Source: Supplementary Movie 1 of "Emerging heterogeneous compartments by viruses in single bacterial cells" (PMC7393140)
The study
The authors use live-cell fluorescence microscopy and in situ hybridization to follow phage lambda DNA, host replication factors, transcripts and capsids in single Escherichia coli cells, and ask how these are arranged in space.

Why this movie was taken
It is the no-phage control. E. coli strain LZ1557 (MG1655 background, dam-deleted) grows uninfected on an M9-maltose agarose pad at 30 °C, under widefield epifluorescence (100x objective). Five stacked panels, top to bottom: Merge (with phase contrast); Single DNA (yellow, SeqA-mKO2, which binds methylated phage DNA when present); DnaB (blue, DnaB-mTurquoise2, the host replicative helicase); Replicated DNA (red, TetR-mCherry from a plasmid, which binds tetO arrays carried by the reporter phage); Capsid (green channel, for gpD-mNeongreen, encoded by the reporter phage and so not carried by these cells). A clock in minutes is printed, from 000 to 179 min; infection movies of this strain were imaged every 10 min. The scale bar length is not given for the movie.

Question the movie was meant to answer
How are the reporter signals distributed in cells without phage, and does this change as the cells grow?

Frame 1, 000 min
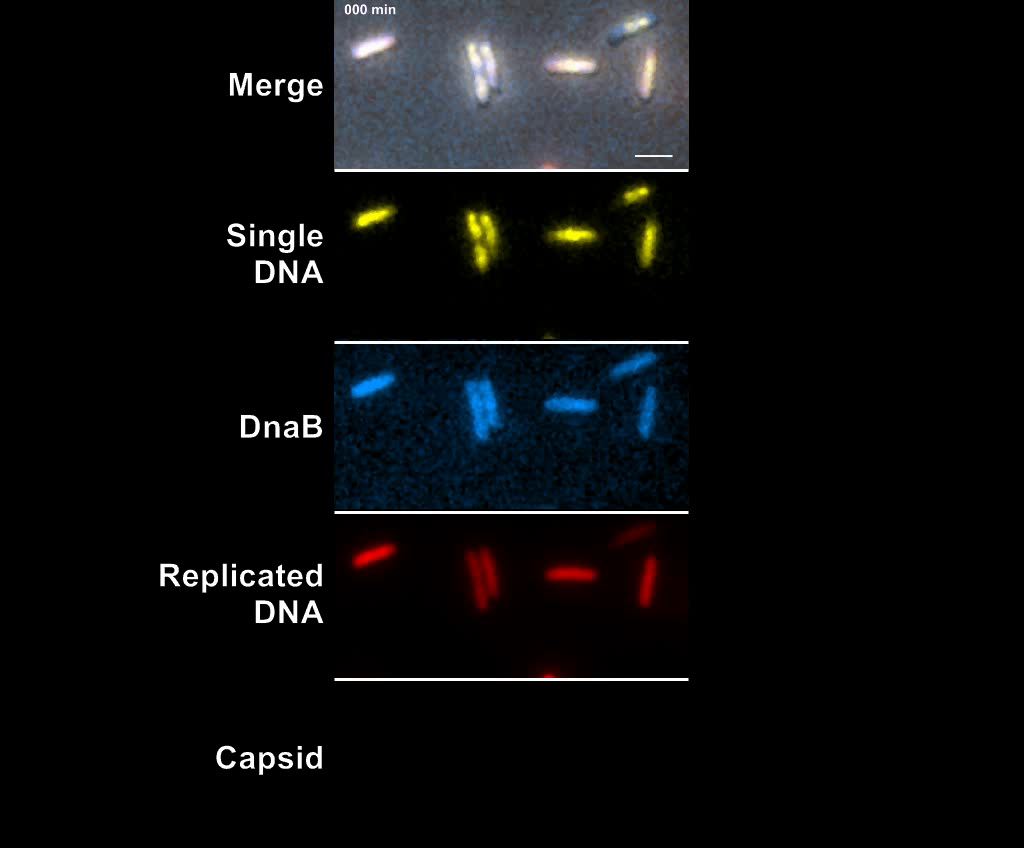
These uninfected E. coli cells carry reporters for a phage that is absent, so the frame shows where each protein sits without its viral target. SeqA normally binds methylated GATC sites, but without Dam the host cannot methylate its own; earlier work with SeqA-mKO2 in a dam-deleted host treats host DNA as unlabelled (PMC5303824). In an infected cell, incoming methylated phage DNA would therefore be SeqA's main specific target, TetR would gather on the phage's tetO arrays as copies accumulate, and lambda would recruit DnaB from the host to replicate its genome. The control asks what patterns the cells make on their own, and whether growth changes them.

At the start, six rods lie in view, two of them side by side, with another signal at the field edge. SeqA is uneven, concentrated in the cell interior and forming two separated lobes in one of the paired cells. That resembles nucleoids, probably through weak binding to unmethylated chromosome, though no DNA stain confirms it. DnaB fills the rods fairly evenly; some hexamers presumably work at chromosomal forks, but no distinct foci stand out, and the brightest rod reaches the display ceiling, where a focus could be hidden. TetR is also spread through each cell, as expected without tetO arrays. One cell is much dimmer, perhaps from lower plasmid copy number or expression, and the paired cells are also dimmer than the bright isolated rods. The capsid panel is completely black, consistent with no gpD fusion gene, although its display floor also hides any weak signal.

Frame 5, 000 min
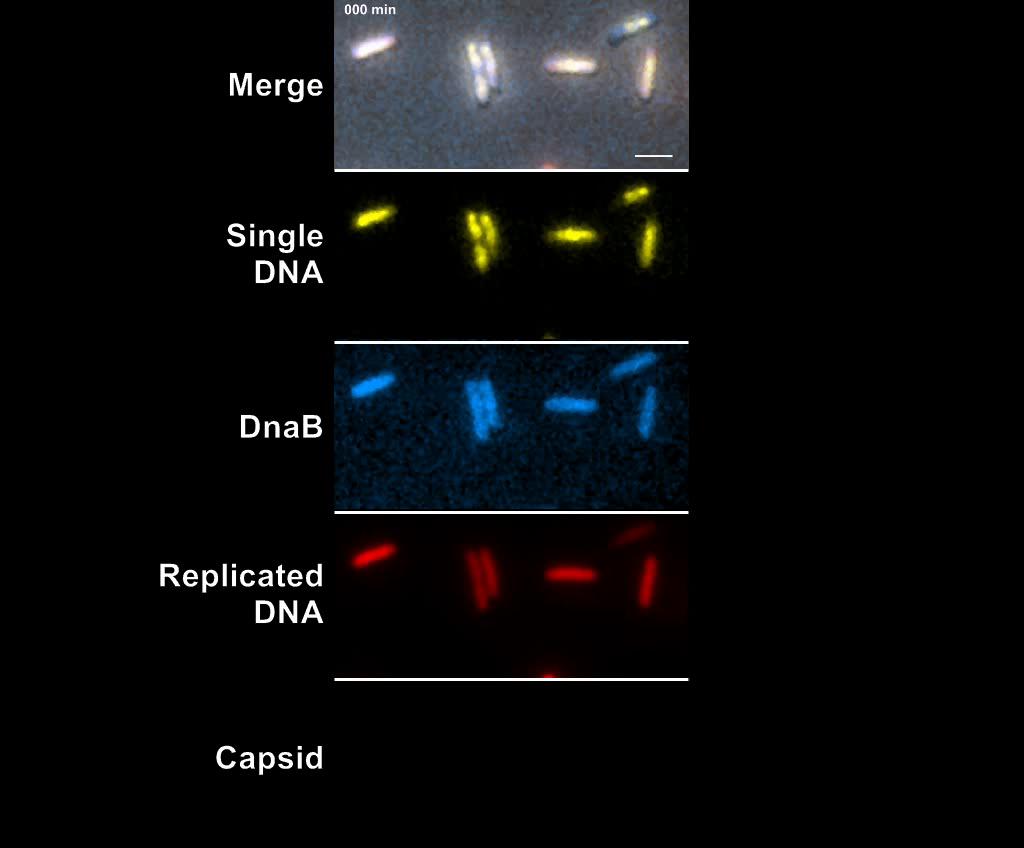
The cells have not changed, because no biological time has passed: the clock still reads 000 min, so this is the same time point held on screen. The rods keep their lengths and neighbours, and SeqA, DnaB and TetR keep the distributions already described. The steadiness therefore cannot be taken as evidence that these patterns are stable, nor that the cells have paused growth. It also means the lobed SeqA and the even DnaB and TetR still rest on one snapshot. Whether SeqA's lobes separate and are shared between daughters, as expected if they follow nucleoids, and whether DnaB and TetR stay diffuse as the cells elongate and divide, can only be judged once the clock advances.

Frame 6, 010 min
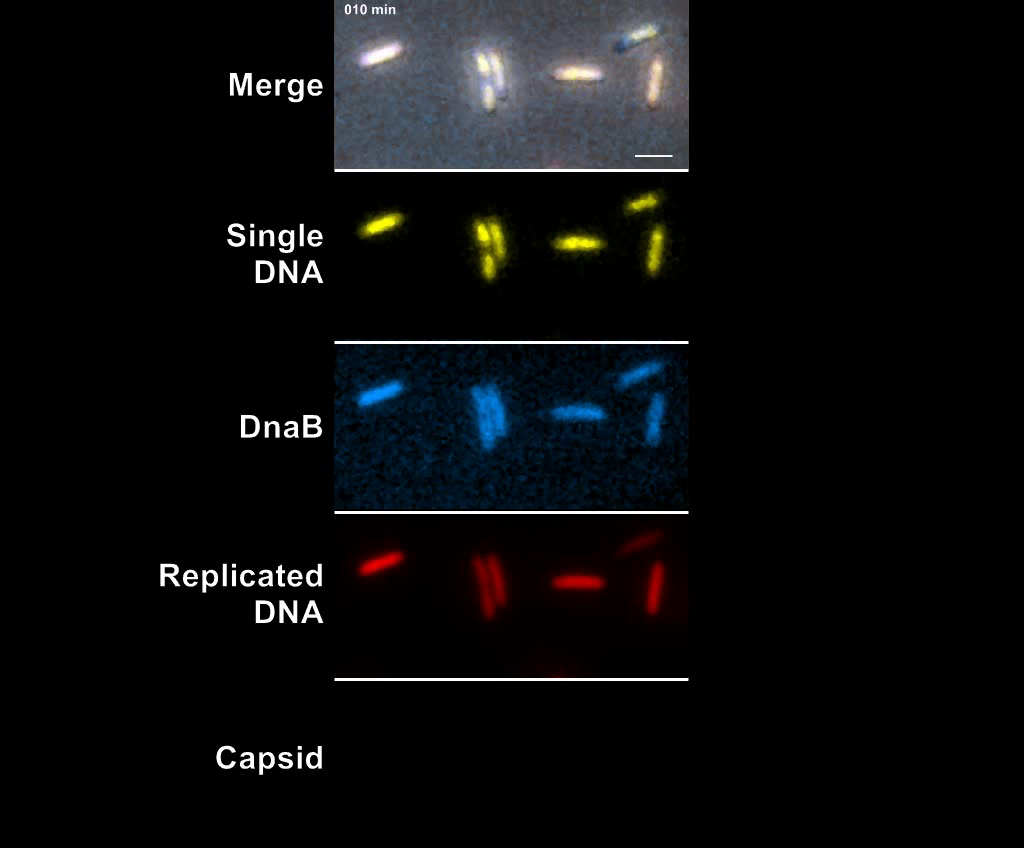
The paired cell with two SeqA lobes now probably holds two segregating nucleoids: the lobes are more compact, with a clearer SeqA-poor gap near midcell. This supports the earlier nucleoid reading, since SeqA weakly held on host chromosomes should move apart with them, though one 10-minute step in a noisy signal could also reflect chromosome rearrangement or a focus change. TetR still runs continuously through that gap, and DnaB shows no clear break there either, so the gap is not simply a lack of cytoplasm and no completed division is evident.

The other rods keep an interior SeqA concentration without a sharp phage-like spot, and none has clearly lengthened. Slow growth on maltose at 30 °C could add too little length to resolve in 10 minutes. All the cells shift together, which is stage or pad drift rather than motility. DnaB and TetR remain diffuse, and the TetR-poor cell remains dim, consistent with a lasting difference in expression or plasmid content.

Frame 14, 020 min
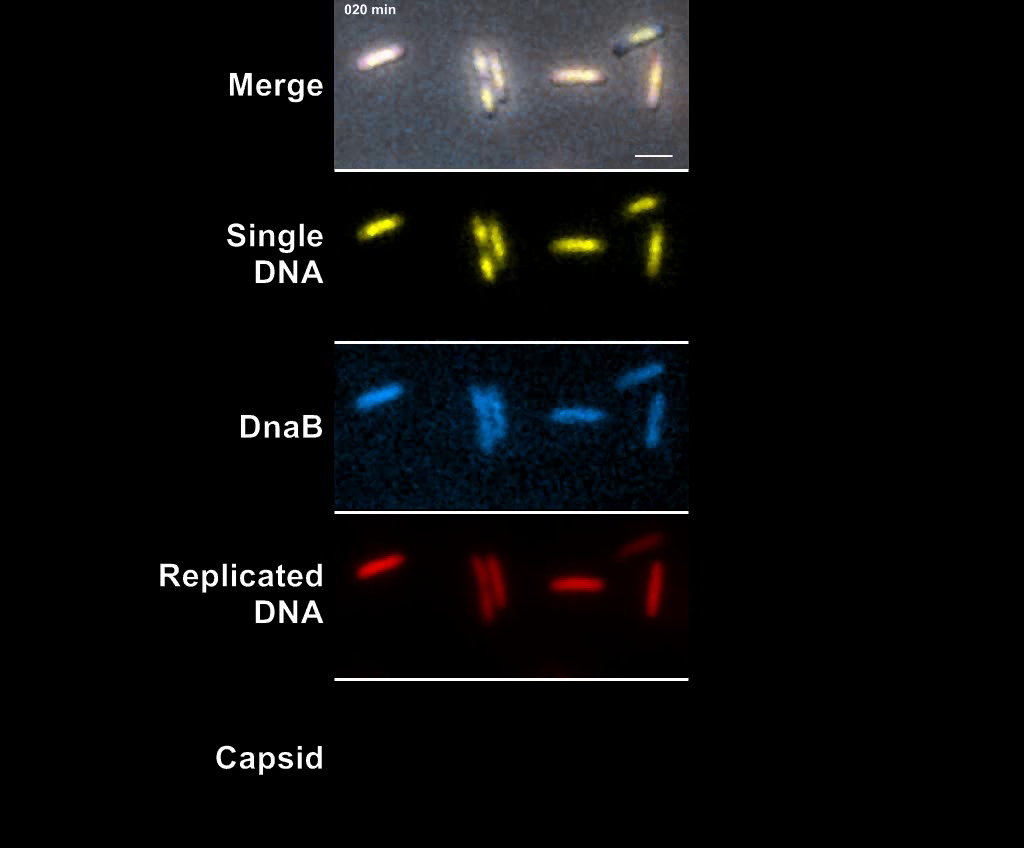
The rods are probably elongating slowly: the isolated cells and the pair look slightly longer than at 10 min, a gain near the resolution limit but shared by several cells. None has divided. The new length comes from wall insertion along the cylinder, and growth at this pace fits maltose at 30 °C.

In the two-lobed cell the SeqA gap near midcell persists while TetR still crosses it, so a second interval supports two segregated nucleoids in one undivided cytoplasm. The lobe nearer the free-standing pole remains compact, while its partner looks dimmer and more diffuse, which could be chromosome rearrangement or slight defocus. The neighbouring rod's SeqA is also less even, perhaps an early hint of segregation.

DnaB is somewhat fainter and grainier, especially in the pair, but no focus stands out from the noise. Bleaching, focus or dilution by growth would explain this better than recruitment to a site. TetR remains diffuse, with the same cell still dim.

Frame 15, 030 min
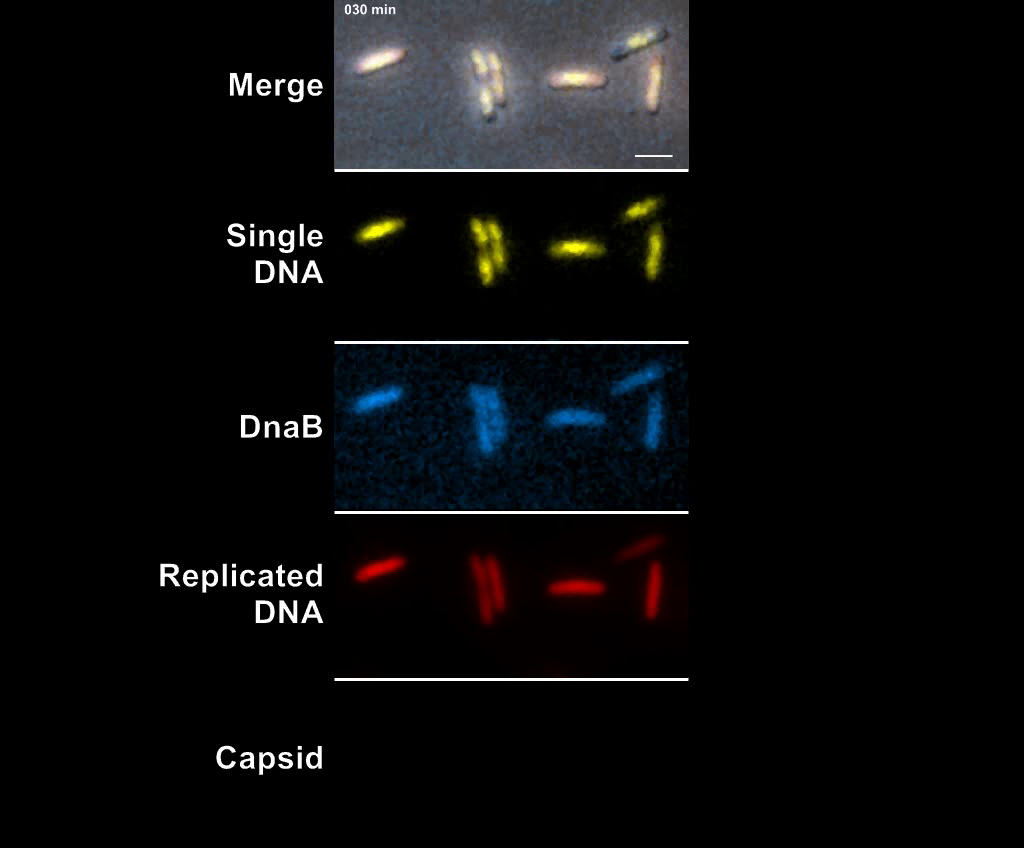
The cells are still elongating slowly, and the second cell of the pair gives only a weak hint of separating its chromosomes. Its SeqA, merely uneven at 20 min, now shows a shallow dip between a compact lobe toward one pole and a dimmer, longer one toward the other. The dip is far shallower than its neighbour's gap and rests on one time point, so noise or chromosome rearrangement could explain it. The neighbour keeps two lobes across a SeqA-poor midcell, now more alike in brightness, so the earlier dimming of one lobe was probably focus or noise. TetR still runs almost unbroken through both cells, so neither shows a septum.

The isolated rod lying between the pair and the far group is slightly longer again, with SeqA strongest at its centre and weaker toward the poles. That fits a single central nucleoid earlier in the cell cycle, though focus could sharpen the contrast.

DnaB fills the cells more smoothly than at 20 min, so the earlier graininess was probably noise. Without phage, neither DnaB nor TetR forms a persistent focus.

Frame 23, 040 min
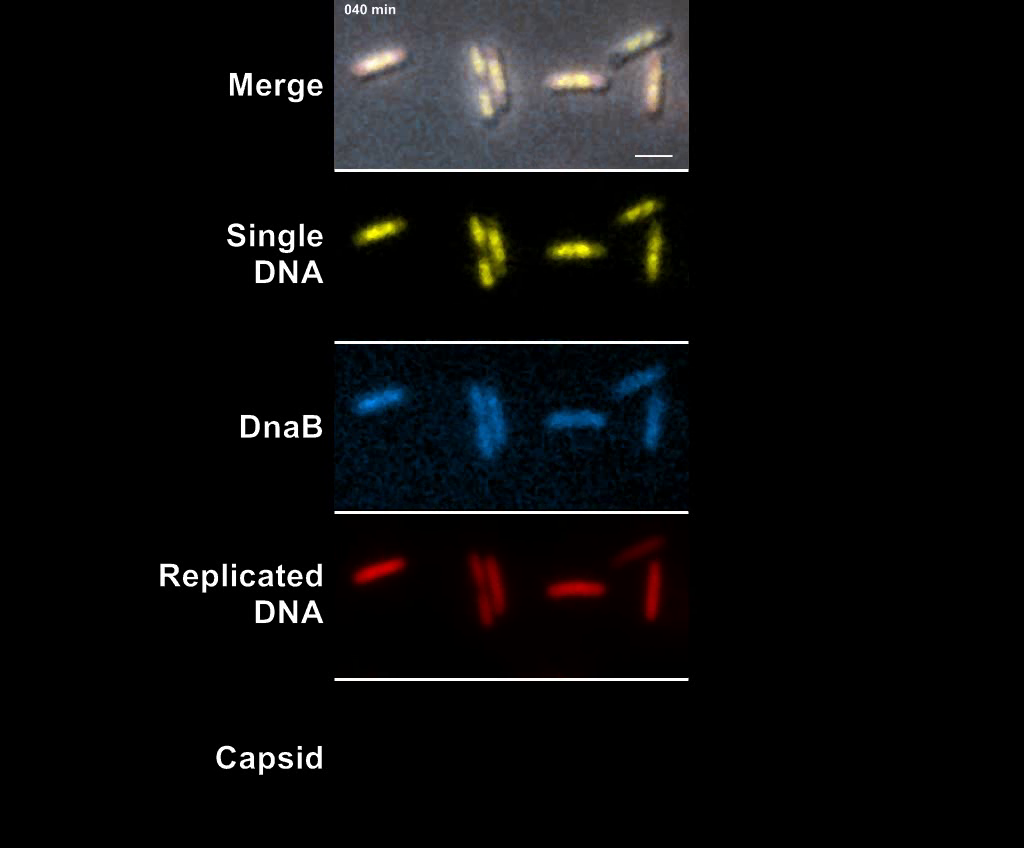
The most advanced cell of the pair may be starting to divide between its separated chromosomes. Its SeqA-poor gap near midcell is broad and persists for another interval, as expected of segregated nucleoids, and TetR there has now fallen to about 0.7 of the level on either side, from about 0.9 at 30 min. DnaB dips at the same place. SeqA follows the nucleoid, but TetR fills the cytoplasm, so a shared dip suggests that a constriction or septum is thinning the cytoplasm at midcell. One time point cannot show that it will last, or whether cytoplasm still connects the halves.

The adjacent cell is less clear: its SeqA-rich lobe now grades into a longer, dimmer stretch toward the opposite pole, so it has no stable gap, and its TetR is unbroken.

In the isolated rod between the pair and the far group, the single central SeqA peak has broadened into an uneven band. Its chromosome may be spreading as it replicates, but the phase outlines also look different, so a focus shift could contribute.

Elsewhere DnaB and TetR remain diffuse and the TetR-poor cell stays dim, so chromosome rearrangement does not by itself create phage-like foci.

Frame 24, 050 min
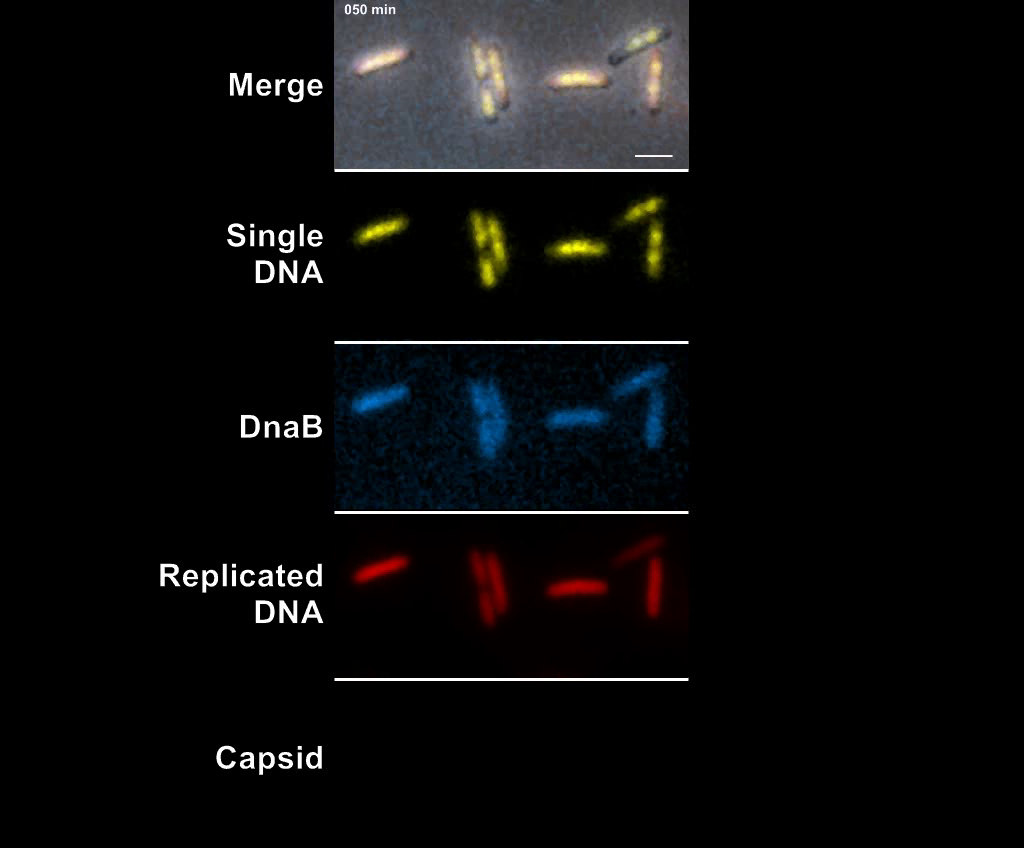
The most advanced cell of the pair is now probably closing a septum between its chromosomes. TetR at midcell has dropped to about 0.6 of the level in the two halves, deeper than at 40 min. DnaB falls by a similar amount at the same place, and both dips coincide with the gap between the SeqA-rich nucleoids. Two unrelated cytoplasmic proteins thinning together over two intervals fit a constriction between segregated nucleoids better than noise. Blur and the glow of the neighbour leave open whether the halves are already sealed from each other. The adjacent cell shows no such TetR dip, so the two are out of step.

The rod in the far group that carries normal TetR shows two SeqA lobes with a dip between them, where the signal was more continuous at 40 min. It may be starting to segregate its chromosomes, but one noisy time point cannot separate this from a brief rearrangement. The isolated rod between the groups keeps one long SeqA band without a lasting split.

DnaB and TetR still form no persistent foci, so the uninfected pattern remains nucleoid-like SeqA with diffuse helicase and repressor.

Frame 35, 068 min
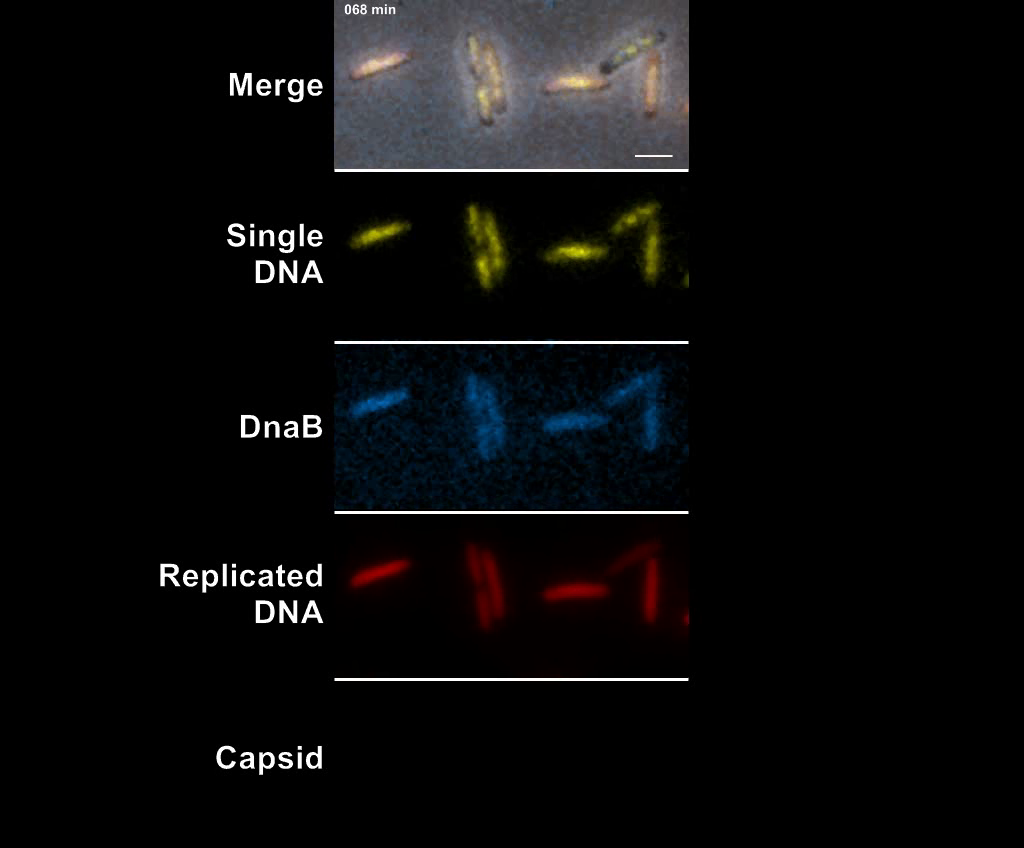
The most advanced cell of the pair now behaves as two compartments, while the others elongate undivided. Its midcell dips in TetR and DnaB have persisted since 50 min at about 0.6 to 0.7 of the flanking level, between two SeqA-marked nucleoids, and a notch shows in its phase outline there. That fits a closed or nearly closed septum, with the two halves still lying end to end. The nucleoid nearer the free-standing pole, compact until 61 min, now looks longer and dimmer, perhaps spreading into added length. The neighbouring paired cell has no TetR dip.

The paired cells have gained about an eighth in length over these 18 minutes and the isolated rods slightly less, by steady wall growth on maltose. The far-group rod with normal TetR has lost its two SeqA lobes, so they did not mark a lasting segregation.

SeqA, DnaB and TetR all fall by about a fifth or more in every cell between 50 and 61 min, then stay level to 68 min. One step shared by three unrelated proteins points to focus or illumination rather than regulation or gradual bleaching. DnaB and TetR still form no persistent foci.

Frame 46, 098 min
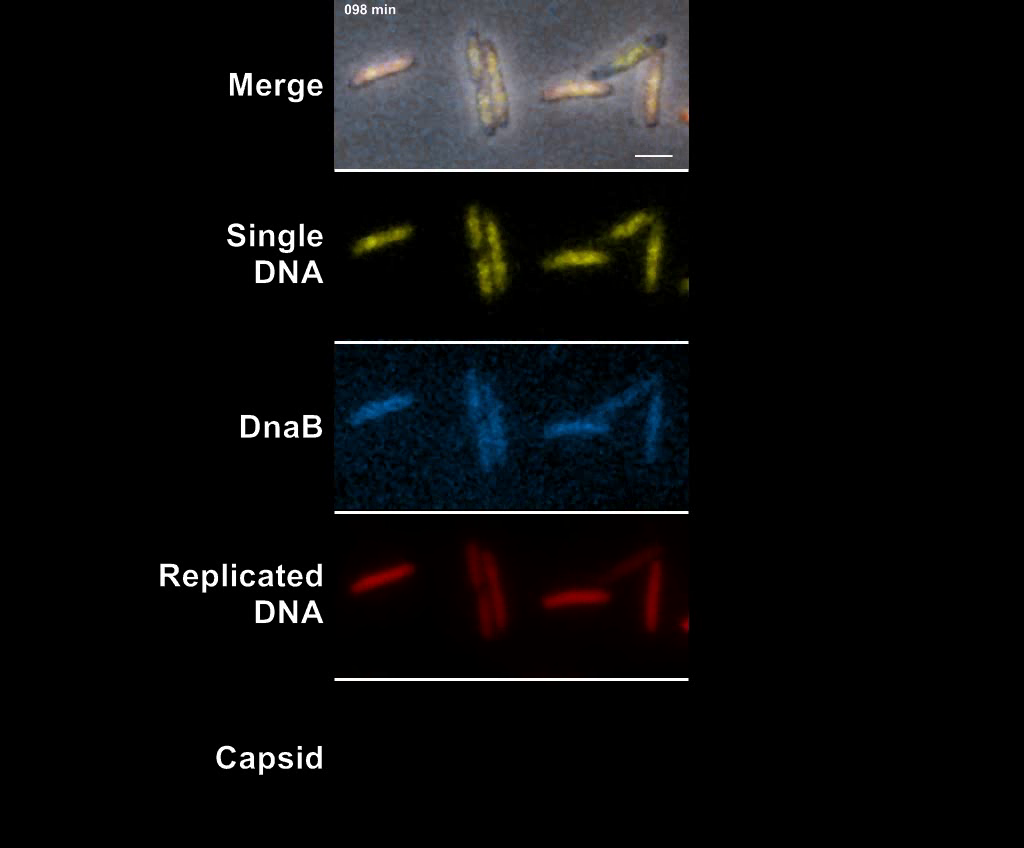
The two halves of the most advanced paired cell keep growing as separate compartments, and its neighbour shows no clear septum yet. TetR and DnaB remain low at the first cell's midcell at 78, 88 and 98 min, no deeper than before, as expected if septation is finished and blur sets the remaining signal. SeqA again forms two lobes across that gap, so the longer, dimmer lobe at 68 min was probably not lasting chromosome spreading. In the neighbour, TetR stays nearly continuous, with only a slight midcell fall at 98 min. The two cells are therefore well apart in their division cycles.

The paired cells lead, gaining roughly a tenth to a fifth in length over 30 minutes, while the isolated rods gain less than a tenth. Such slow growth can account for rods that have not yet divided.

The TetR-poor cell has lengthened too. Its SeqA stays in the interior, leaving the pole nearest the isolated rod depleted, as expected if SeqA follows a nucleoid that does not fill the cell.

TetR falls slightly in the pair and hardly at all in the isolated rods. Growth still produces no persistent DnaB or TetR focus, and the capsid panel remains black.

